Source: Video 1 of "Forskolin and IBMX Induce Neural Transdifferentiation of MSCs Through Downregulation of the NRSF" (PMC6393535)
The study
The authors culture mesenchymal stem cells (MSCs) from rat bone marrow and ask whether the transcriptional repressor NRSF has a role in the neural-like changes produced by forskolin and IBMX, two drugs that raise cAMP. They lower or raise NRSF and test gene expression and responses to neurotransmitters.

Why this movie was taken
It belongs to the NRSF knockdown experiment. MSCs were transfected with siRNA against NRSF (50 nM in the matching figure), and after 72 h were loaded with the calcium dye Fluo-4 and filmed live on a confocal microscope at 37 °C. Colour is a spectral intensity scale: cool colours (blue) mean low Fluo-4 signal, warmer colours mean higher signal, i.e. more cytosolic calcium. By the methods, images were taken every 1.137 s, and buffer with dopamine (final 100 µM) was added after 15–20 images; 200–300 images were recorded. The file seems to show each image about twice. Single panel; no clock, scale bar or mark of dopamine addition is visible in the frames supplied.

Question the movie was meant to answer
Does cytosolic calcium change in these cells after dopamine is added, and if so in which cells, when, and how strongly?

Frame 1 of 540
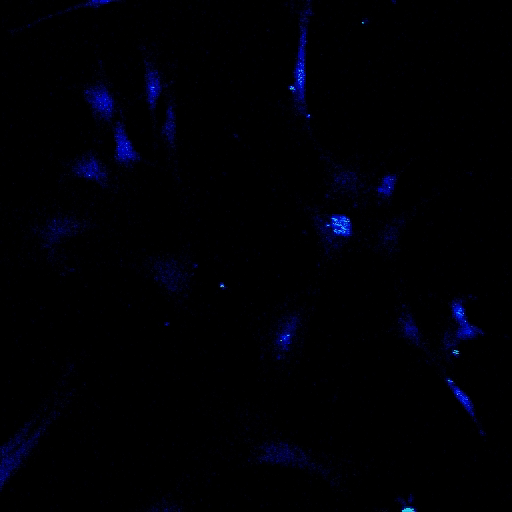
These rat marrow MSCs are at rest, holding cytosolic calcium low: in cells generally, pumps (PMCA, SERCA) keep it near 100 nM against far higher levels outside and in the ER. Fluo-4 accordingly reports a weak signal in nearly every cell, from thin spindle-shaped cells to broad, flat ones that barely rise above background. Spindle and compact cells are somewhat brighter than spread ones, but Fluo-4 is not ratiometric, so cell thickness and dye loading could explain this as well as resting calcium. The small intense specks, some lying off any cell body, are probably debris or compartmentalised dye; one compact, grainy bright cell may be rounded or stressed.

The siRNA should by now have lowered NRSF, a repressor that in non-neuronal cells silences neuronal genes, including channels and receptors. The experiment asks whether cells so treated can turn dopamine into a calcium signal. Known routes include Gq-coupled signalling through PLC and IP3 to ER release, and calcium entry through membrane channels; D1-type receptors mainly raise cAMP, so calcium would be an indirect readout. By the methods, dopamine is not yet present, so this frame is the baseline. It cannot show NRSF level, receptor expression or spontaneous activity.

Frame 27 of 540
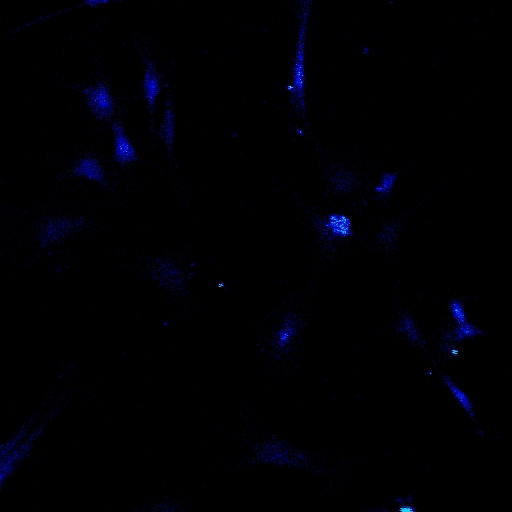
The MSCs stay at rest, but the dish is disturbed late in this stretch, probably because buffer with dopamine is now being added. Spindle, compact and spread cells hold their low Fluo-4 level until about frame 19. Then, over frames 20–27, all the cells shift sideways together very slightly and nearly all dim, the flattest most. A common shift with dimming points to a mechanical push and small focus change, not to every cell clearing calcium at once. No lasting rise or wave appears, so extrusion and ER uptake probably balance leak.

Every frame here is a distinct image, so at the stated 1.137 s this baseline lasts about 20 s and the jolt comes at images 20–27, just after the scheduled 15–20. The recording is longer than the protocol describes, however, so times in seconds stay provisional. Human fat-derived MSCs oscillate spontaneously and out of step, and some stay silent for 20 minutes (PMC5397732), so this baseline is too short to exclude spontaneous activity.

The compact, grainy cell stays brightest, which fits heavy or compartmentalised dye or a stressed cell. Some bright specks move independently of the cells and are probably loose debris.

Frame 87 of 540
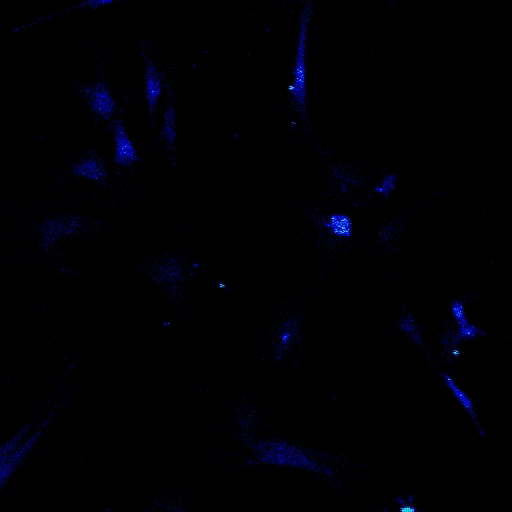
One broad, flat MSC near the bottom edge has begun to raise its cytosolic calcium, starting in one of its extensions. The extension pointing toward the right-hand spindle cell brightens from about frame 67 and levels within some 5–10 s, while the thick cell body turns up only at about frame 72 and is still climbing at frame 87. Calcium thus rises locally first and then involves the body, as release or entry that starts in one part of a cell and spreads would do. The other cells do not rise with it, so a focus or laser change across the field is unlikely.

If the jolt around frames 20–29 was the dopamine going in, this rise starts some 40–45 images later, about 45–50 s. That lag is long for mixing alone. It could reflect weak receptor drive or slow IP3-driven release, but with one cell responding a spontaneous transient remains possible.

Most other cells are not silent but slowly losing signal: flat cells and the compact cell fall by roughly a third, the grainy cell by under a tenth. Such unequal loss could combine bleaching, dye leaving the cell and a falling resting calcium. The right-hand spindle cell has just stopped falling and turns upward in the last few frames.

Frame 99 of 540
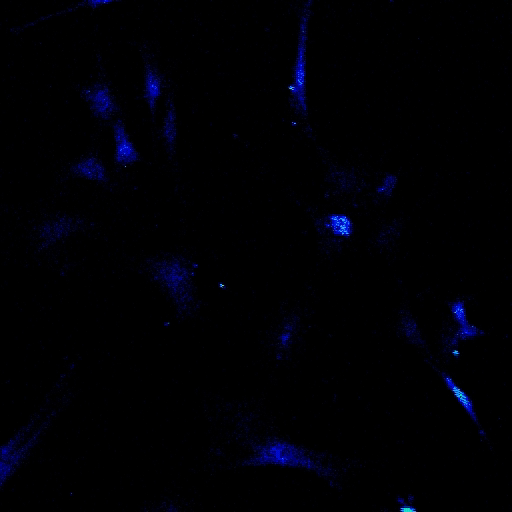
More MSCs are now raising cytosolic calcium, each on its own schedule. The thin spindle cell at the right, just turning upward at frame 87, climbs steeply along its body and nearly doubles its Fluo-4 signal by frame 99, about 14 s later. The broad cell near the bottom edge is in its own fastest phase and nears its peak, most around its centre, where greater thickness, perinuclear ER or nuclear dye could each enhance the signal. A third, very flat cell left of centre starts at about frame 93 and has more than doubled its faint signal by frame 99. The side facing the field centre gains before the far extension, so its release or entry also seems to begin locally.

The forked cell beside the right-hand spindle cell edges up as well, and the long cell at the lower left stops falling and begins to rise near the edge of view.

Several separated cells rising within about 30 s after a quiet start fit a shared stimulus, presumably dopamine, with cell-specific delays. Differences in receptor number, IP3 sensitivity or calcium entry could set these delays, as could uneven mixing. No signal is seen passing between them. The upper-left cluster keeps drifting slightly down, so responsiveness is still patchy.

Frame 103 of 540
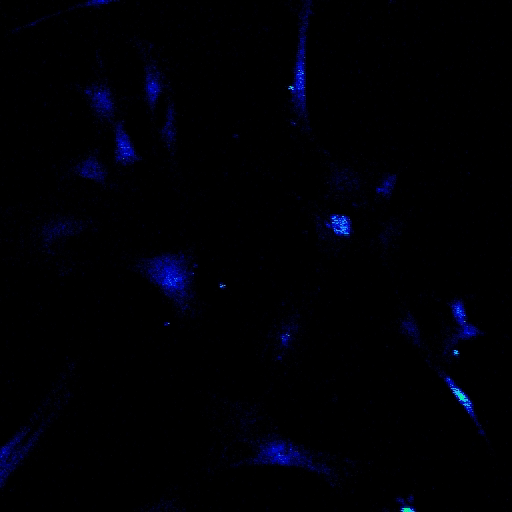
The flat MSC left of centre now commits to a full calcium rise, which sweeps across the cell. Its faint Fluo-4 signal at frame 99 more than doubles by frame 103, about 4–5 s later. The side facing the field centre is already half risen at about frame 99, the thick body about 1–2 s later, and the long far extension only at frames 102–103. The slow start, steep climb and directed spread together fit a regenerative wave, in which calcium from one IP3-receptor cluster sensitises the next, although spreading entry cannot be excluded.

The right-hand spindle cell still climbs along its middle, while the broad cell near the bottom edge changes little, as if release or entry were now nearly balanced by pumping. The responders are thus at different phases, which fits cell-specific thresholds under a shared stimulus. Human fat-derived MSCs likewise answer noradrenaline in an all-or-nothing way, and only a small fraction of them respond (PMC5011778). The upper-left cluster, lying nearest the new responder, stays at baseline, so there is still no sign of spread between cells.

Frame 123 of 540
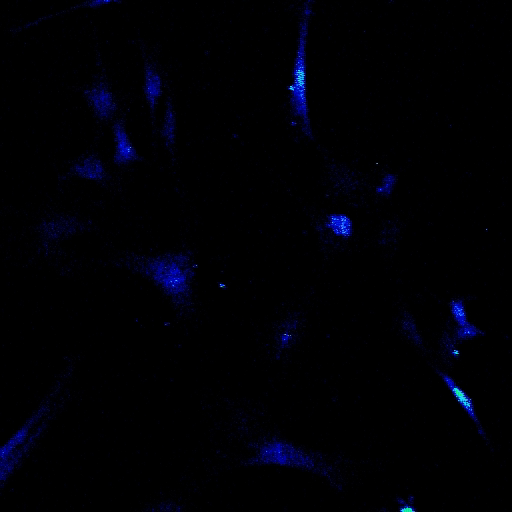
Another MSC, the tall spindle cell at the top, is now raising its cytosolic calcium, while the earlier responders have peaked. Its rise begins at about frame 95–100 in the part nearest the field centre, where the signal more than doubles, then builds in the thick middle; the outer end is still low at frame 123. The climb takes over 20 s and moves along the cell, so calcium release or entry probably starts at one end and recruits the rest slowly, much more slowly than in the flat cell.

The long cell at the lower left also responds clearly, its signal rising by more than a third and advancing along its process. The forked cell beside the right-hand spindle cell brightens a little more.

The right-hand spindle cell reaches its maximum near frame 119. The flat cell left of centre peaks at about frame 107 and has lost nearly a fifth by frame 123, and the broad cell sags by about a tenth, so removal already outpaces release or entry there.

The upper-left cluster drifts slightly down and the compact, grainy cell barely changes, arguing against a field-wide brightening. The tall cell's lag after the early jolt is well over a minute, so the link to dopamine remains presumptive.

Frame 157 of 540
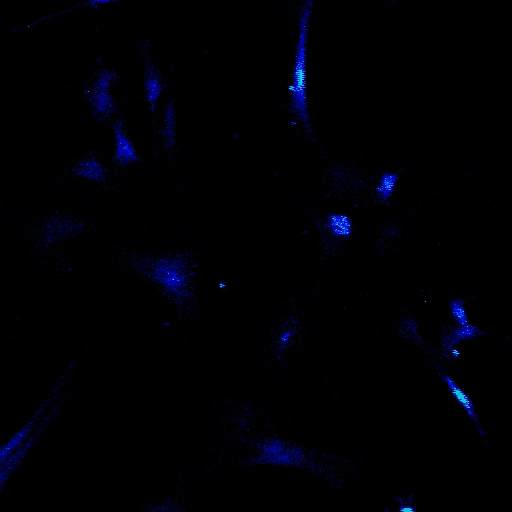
Two more sites now raise cytosolic calcium. The small compact MSC just above the grainy bright one begins at about frame 127 and nearly triples its Fluo-4 signal by frame 157, a climb of some 30–35 s. In the upper-left cluster, a lobe at the top of the irregular cell, almost dark before, becomes visible from about frame 140 and grows steadily, while the body just below it stays low. A waist separates lobe from body, so it may be a small neighbouring cell or one end of the same cell. If the jolt near frames 20–29 was dopamine arriving, these sites lagged by about two minutes. Mixing alone seems unlikely to explain that, so weak receptor coupling, slow store loading or spontaneous activity are all possible. The grainy cell and the very flat neighbours do not rise, so calcium is not visibly spreading from the compact cell.

In the tall spindle cell the middle reaches a plateau by about frame 130, and the rise then travels out to its far end. The right-hand spindle cell has passed its peak and lost about a seventh; the flat cell left of centre and the broad cell also fall. Removal probably now exceeds release or entry in these early responders, perhaps with receptor desensitisation.

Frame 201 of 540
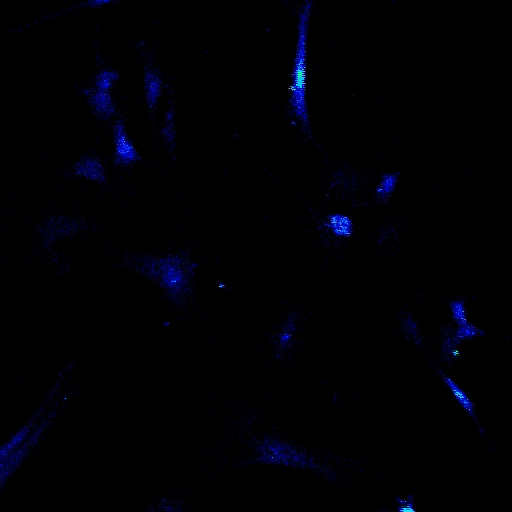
The MSCs are now diverging: several earlier responders clear calcium while others rise again or join late. Over about 50 s the right-hand spindle cell loses more than a quarter of its Fluo-4 signal but stays above its pre-rise level. The compact cell above the grainy one peaks at about frame 162 and falls by some 40%, so its rise and most of its recovery take about 80 s. The broad cell near the bottom edge also sags, and the flat cell left of centre declines apart from a small shoulder near frame 170. Falling release or entry, with pumps restoring balance, would explain this; receptor desensitisation is one possible cause.

The tall spindle cell dips slightly until about frame 179 and then climbs to a new maximum near frame 201, suggesting a second bout of release or entry on top of a plateau. Bleaching alone cannot set these time courses, though a nearby speck also brightens, so a small focus shift could contribute.

In the upper-left cluster, the lobe above the irregular cell doubles and then levels off by about frame 179, while the body below has barely begun to stir. The triangular cell rises slowly by nearly a third, a gradual response quite unlike the abrupt onset in the flat cell.

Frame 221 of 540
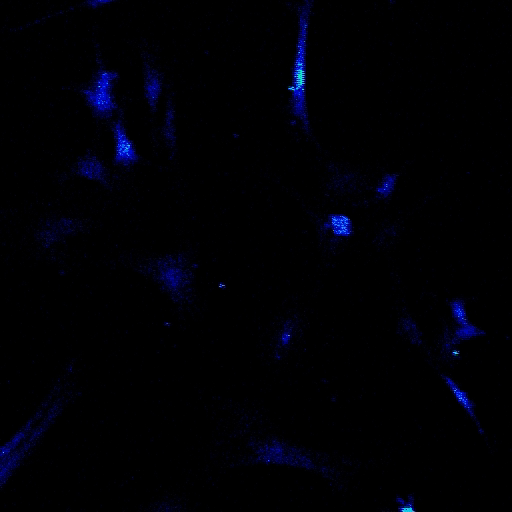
The body of the irregular MSC at the upper left of the cluster is now raising its cytosolic calcium, starting next to the lobe that lit up earlier. Its Fluo-4 signal turns up at about frame 203 where it joins the lobe and nearly doubles overall by frame 221, with the lower end lagging. The lobe itself climbs again at the same time. This order fits a wave of release moving from lobe to body, within one cell or between two closely apposed ones, after the lobe had held its own raised level for about half a minute. The triangular cell just below keeps climbing steadily, from before the body began.

These close neighbours make signalling between cells, by gap junctions or released ATP, plausible for the first time here. The triangular cell started before the adjoining body, however, and the other cluster cells stay low, so independent late responses fit as well. If dopamine arrived near frames 20–29, this lag exceeds three minutes, which makes spontaneous activity harder to exclude.

Meanwhile the flat cell left of centre and the right-hand spindle cell keep losing signal, probably as pumping outpaces release or entry, and the tall spindle cell comes down about a tenth from its second peak.

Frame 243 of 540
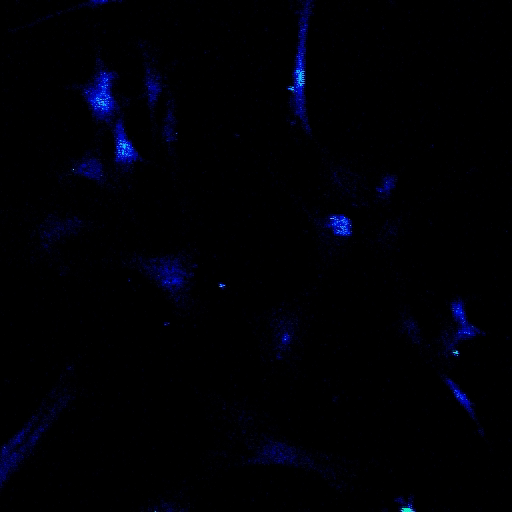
The irregular MSC at the upper left of the cluster completes its calcium rise. Over about 25 s its Fluo-4 signal moves down through the thick lower body, whose lowest part is half risen only at about frame 229, and levels off from about frame 236. A rise that travels some 10–15 s from top to bottom fits regenerative release passing along the cell. The triangular cell below climbs by a further sixth, and the dim cell to its lower left begins to edge up. No front is seen crossing the gaps between cells, so coupling remains unproven.

The flat cell left of centre, which had been losing calcium, recovers: its signal rises by about two-fifths from frame 224 to a peak near frame 236–237, then sags slightly. This could be renewed release after partial ER refilling and recovery of IP3 receptors, the start of an oscillation, but one clear second rise cannot establish that.

The tall spindle cell continues down from its second peak, losing another sixth in its middle while the upper-left cells stay bright. Removal probably now exceeds release or entry there, as it already did in the right-hand spindle cell, which keeps fading.

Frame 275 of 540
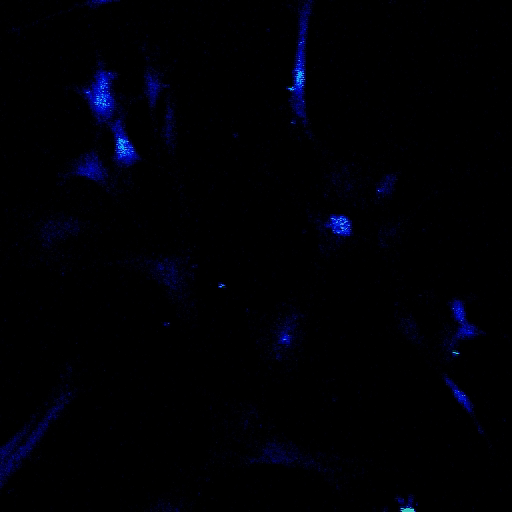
The flat MSC left of centre is now clearing its second calcium rise: its Fluo-4 signal more than halves over about 36 s, fastest up to about frame 264, and ends faint over most of the cell body. The recovery noted earlier was therefore a separate, smaller transient, not a return to a plateau. This fits repeated store release and reuptake, though two rises do not establish a rhythm.

The irregular cell of the upper-left cluster holds its plateau, probably with continuing release or entry matching removal, while the triangular cell still creeps up. Their neighbour, the dim cell below and to the left of the triangular one, brightens by about a third, continuing a slow climb. Local signalling outward through the cluster is possible, but the unequal, long delays and slow slopes fit independent responses equally well.

The cell below centre with a bright core also begins a late response: both its core and the faint body around it gain about a third. The long cell at the lower left brightens for a second time toward frame 275, having held a plateau since its first rise.

The compact cell and the broad cell near the bottom edge dim further, while the right-hand and tall spindle cells decline by about a tenth, leaving the tall one well raised.

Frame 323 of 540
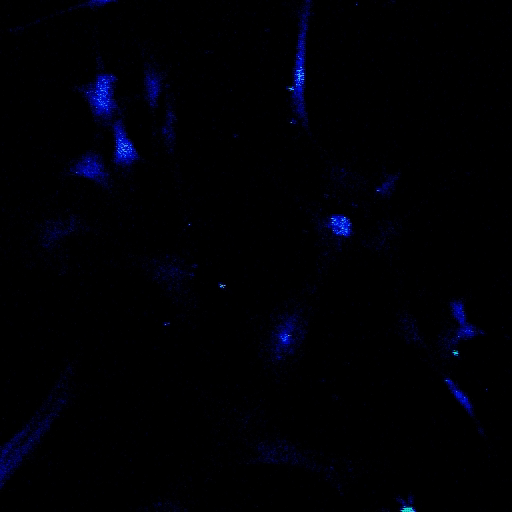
The flat MSC left of centre makes a third, smaller calcium rise. Its Fluo-4 signal climbs from about frame 277 to a peak near frame 291, some 15 s, then falls until little remains by frame 323. Repeated rise and clearance now favours irregular oscillation. Peaks about 150 s and then 60 s apart are too uneven to call a rhythm, and the shrinking size could mean incomplete store refilling or waning receptor drive. Cycles of IP3-receptor release and SERCA reuptake are a likely mechanism, though pulsed entry is possible. Human MSCs can make such spikes unprompted (PMC5397732).

The cell below centre with a bright core carries its late rise to a peak near frame 310, up by about two-thirds since frame 275, in core and body alike. This is a clear response, but a lag of four to five minutes leaves any dopamine link uncertain. The long cell at the lower left peaks a second time near frame 281 and then falls.

The irregular and triangular cells of the upper-left cluster begin to lose calcium slowly after about frame 295, while their dim lower-left neighbour still climbs slightly. The tall spindle cell also drifts down. These opposing changes argue against bleaching or drift as the sole cause.

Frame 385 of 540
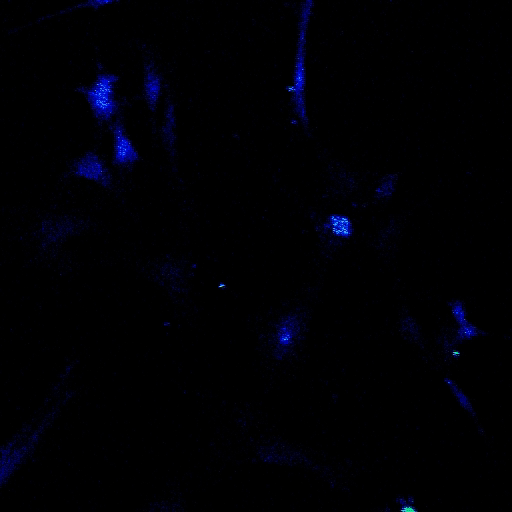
The MSCs are mostly winding down, with one exception. Over about 70 s the tall spindle cell loses another quarter along its middle, the triangular cell fades by a similar share, and the right-hand spindle cell drops sharply between frames 325 and 360 to well below its starting level. The long cell at the lower left, after its two rises, falls by nearly half and also ends below its start. Removal by pumps probably exceeds release or entry in these cells; signals lower than at the outset suggest that bleaching or dye loss also contributes.

The exception is the small spindle cell beside the irregular cell, which had faded steadily all along. From about frame 365 its Fluo-4 signal climbs by about a fifth, while the triangular cell nearby falls. It may be a weak, very late response or spontaneous activity.

The bright-core cell holds a sustained rise, only slightly below its peak level, so its response is a plateau rather than a brief spike. The irregular cell and the dim lower-left cell also hold, so calcium handling remains cell-specific.

The flat cell left of centre stays faint, with no fourth rise more than 100 s after its third peak. Its shrinking transients may have run down, though a longer pause is possible. The compact, grainy cell keeps its signal.

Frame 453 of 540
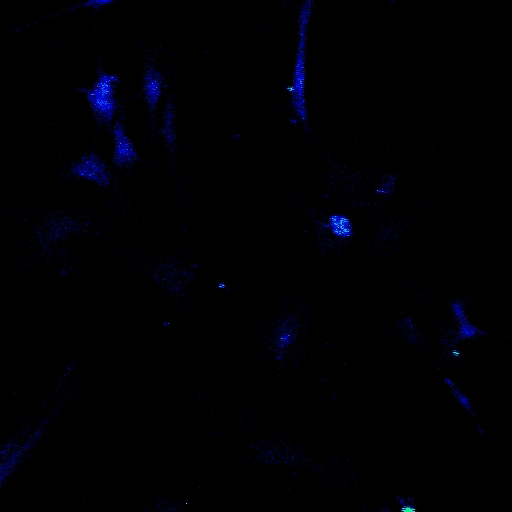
The MSCs keep settling toward rest over nearly 80 s, but not all together. The bright-core cell ends its plateau and loses about two-fifths of its Fluo-4 signal, the faint body and the core falling in parallel. The core rose and fell with the cytoplasm, so it cannot be only fixed bright dye, although bleaching could contribute. The triangular cell of the upper-left cluster loses about a third and is now below its starting level. Pumps have probably restored low calcium in both.

The irregular cell instead gains slightly to about frame 420 before dimming a little, and the dim lower-left cell nearly holds, so residual release or entry there still almost matches removal. The small spindle cell beside the irregular one continues its weak late rise, levelling by about frame 430. The tall spindle cell stays visible along its length and turns slightly upward near the end.

The flat cell left of centre remains faint about three minutes after its third peak, a gap longer than either earlier interval, which strengthens the case that its transients have run down. If dopamine is still in the bath, as the methods imply, its continued presence is not sustaining visible new transients there; desensitisation or depleted stores could explain this, but neither is tested here.

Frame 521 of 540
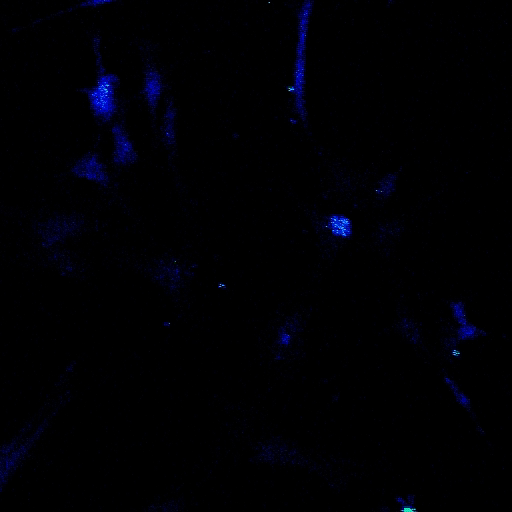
The MSCs stay near rest, with one main exception: the irregular cell of the upper-left cluster still holds raised cytosolic calcium about six minutes after its body began to rise. Its Fluo-4 signal strengthens again to about frame 490 and then slips back to its level at frame 453, so it fluctuates gently on a plateau. The thin process above it becomes visible from about frame 476, as if raised calcium now reaches into it, though a slight change of shape or focus could also bring it into view. Continuing release or entry, perhaps store-operated, probably still balances pumping there; dye trapped in compartments would not readily give such swings.

The tall spindle cell makes a small further rise in its middle, peaking near frame 463, then loses about a third of its signal and ends below its starting level. Its outer end brightens meanwhile, so the two parts of one cell now differ. The triangular and lower-left cells dim by about a fifth to a quarter, while the small spindle cell beside the irregular one keeps most of its late rise.

The flat cell left of centre stays faint more than four minutes after its third peak, so its transients have very probably run down. The early, scattered responses fit dopamine, but without an untreated control the late ones cannot be separated from spontaneous activity.

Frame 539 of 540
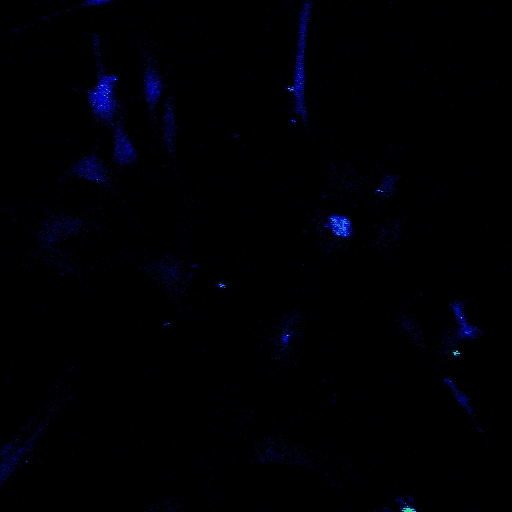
The MSCs change little over these last 20 s or so, and no cell starts a new rise. The irregular cell of the upper-left cluster stays brightest among the responders but loses about an eighth of its Fluo-4 signal, continuing a slow fall, so removal may at last be overtaking release or entry there. The flat cell left of centre stays faint, so its run of three shrinking transients ends without a fourth.

Over the whole recording, ten cells rose clearly: the broad cell, the right-hand and tall spindle cells, the flat cell left of centre, the long lower-left cell, the compact cell, the irregular, triangular and lower-left cells of the cluster, and the bright-core cell. Two more rose weakly: the forked cell beside the right-hand spindle cell and the small spindle cell beside the irregular one. Onsets ran from about frame 67 to beyond frame 360, with time courses from repeated transients to long plateaus. Such patchiness would fit uneven receptor expression, knockdown or store coupling after a shared dopamine stimulus. This movie alone, however, cannot show that dopamine caused the rises or that lowering NRSF enabled them; that needs buffer-only and control-siRNA cells.

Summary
Resting MSCs hold cytosolic calcium low by pumping it out of the cell and into the ER; a rise means release or entry has outpaced removal. Every frame is a distinct image, so at the stated 1.137 s the movie lasts about 10 minutes; the protocol's 200–300 images do not match, so times in seconds are provisional. Cells were quiet until the whole field shifted and dimmed at frames 20–29, probably as buffer was added. Most then lost signal slowly. The broad cell near the bottom edge rose first (frame 67, about 45 s later), then the right-hand spindle cell (about 85), the flat cell left of centre (93), the long lower-left cell (about 95), the tall spindle cell (about 100) and the compact cell (about 127). The upper-left cluster followed: the lobe of the irregular cell (140), the triangular cell (about 157), the irregular cell's body (203) and the lower-left cell (about 230). The bright-core cell rose from about 240.

Recovery differed by cell. The compact cell made one transient, the flat cell three shrinking ones, and the tall spindle and bright-core cells long plateaus. By the end most signals were near or below their start, while the irregular cell stayed raised. IP3-driven release, calcium entry and SERCA/PMCA clearance could produce these patterns, but the movie cannot separate them.

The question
The movie answers partly. Calcium rises clearly in ten cells, more than half of those in view, and weakly in two more; the grainy cell and several very flat or small cells only hold or fade. Frames 1–19 give the baseline and frames 67–123 the first five clear rises, about 45–85 s after the probable addition; the rest come up to several minutes later. The tall spindle and irregular cells become brightest, but relative to their own pre-rise level the flat cell left of centre (about sevenfold) and the broad and compact cells (three- to fourfold) change most. These ratios are rough, because Fluo-4 is not ratiometric and the display cuts off dim signal. The addition is unmarked and no control is shown in this movie. Rat marrow MSCs are already reported to carry dopamine receptors (PMC9259353), and human MSCs oscillate spontaneously, with one cited count of about eight spikes per 30 minutes (PMC5397732). Neither dopamine nor NRSF loss is therefore proven as the cause.

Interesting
The flat cell left of centre rose three times (peaks near frames 107, 237 and 292), each time less. This could be ER release and refilling with waning receptor drive. I am confident of the repeats, less so of the mechanism. Block SERCA or IP3 receptors, or remove external calcium, in longer recordings.

Calcium spread within cells. The rise crossed the flat cell in about 5 s, began in an extension of the broad cell, and moved along the tall spindle cell over about 40–50 s. Local release that recruits neighbouring IP3 receptors would do this. I am fairly sure of the order and unsure of the mechanism. Test with faster imaging and local IP3 uncaging.

In the upper-left cluster, the lobe, the triangular cell, the irregular cell's body and the lower-left cell brightened in turn, and the body rose from the lobe downward. Gap junctions or released ATP could link the cells, but no wave was seen crossing between separate ones, so my confidence is low. Test with gap-junction blockers, apyrase, or stimulation of one cell.

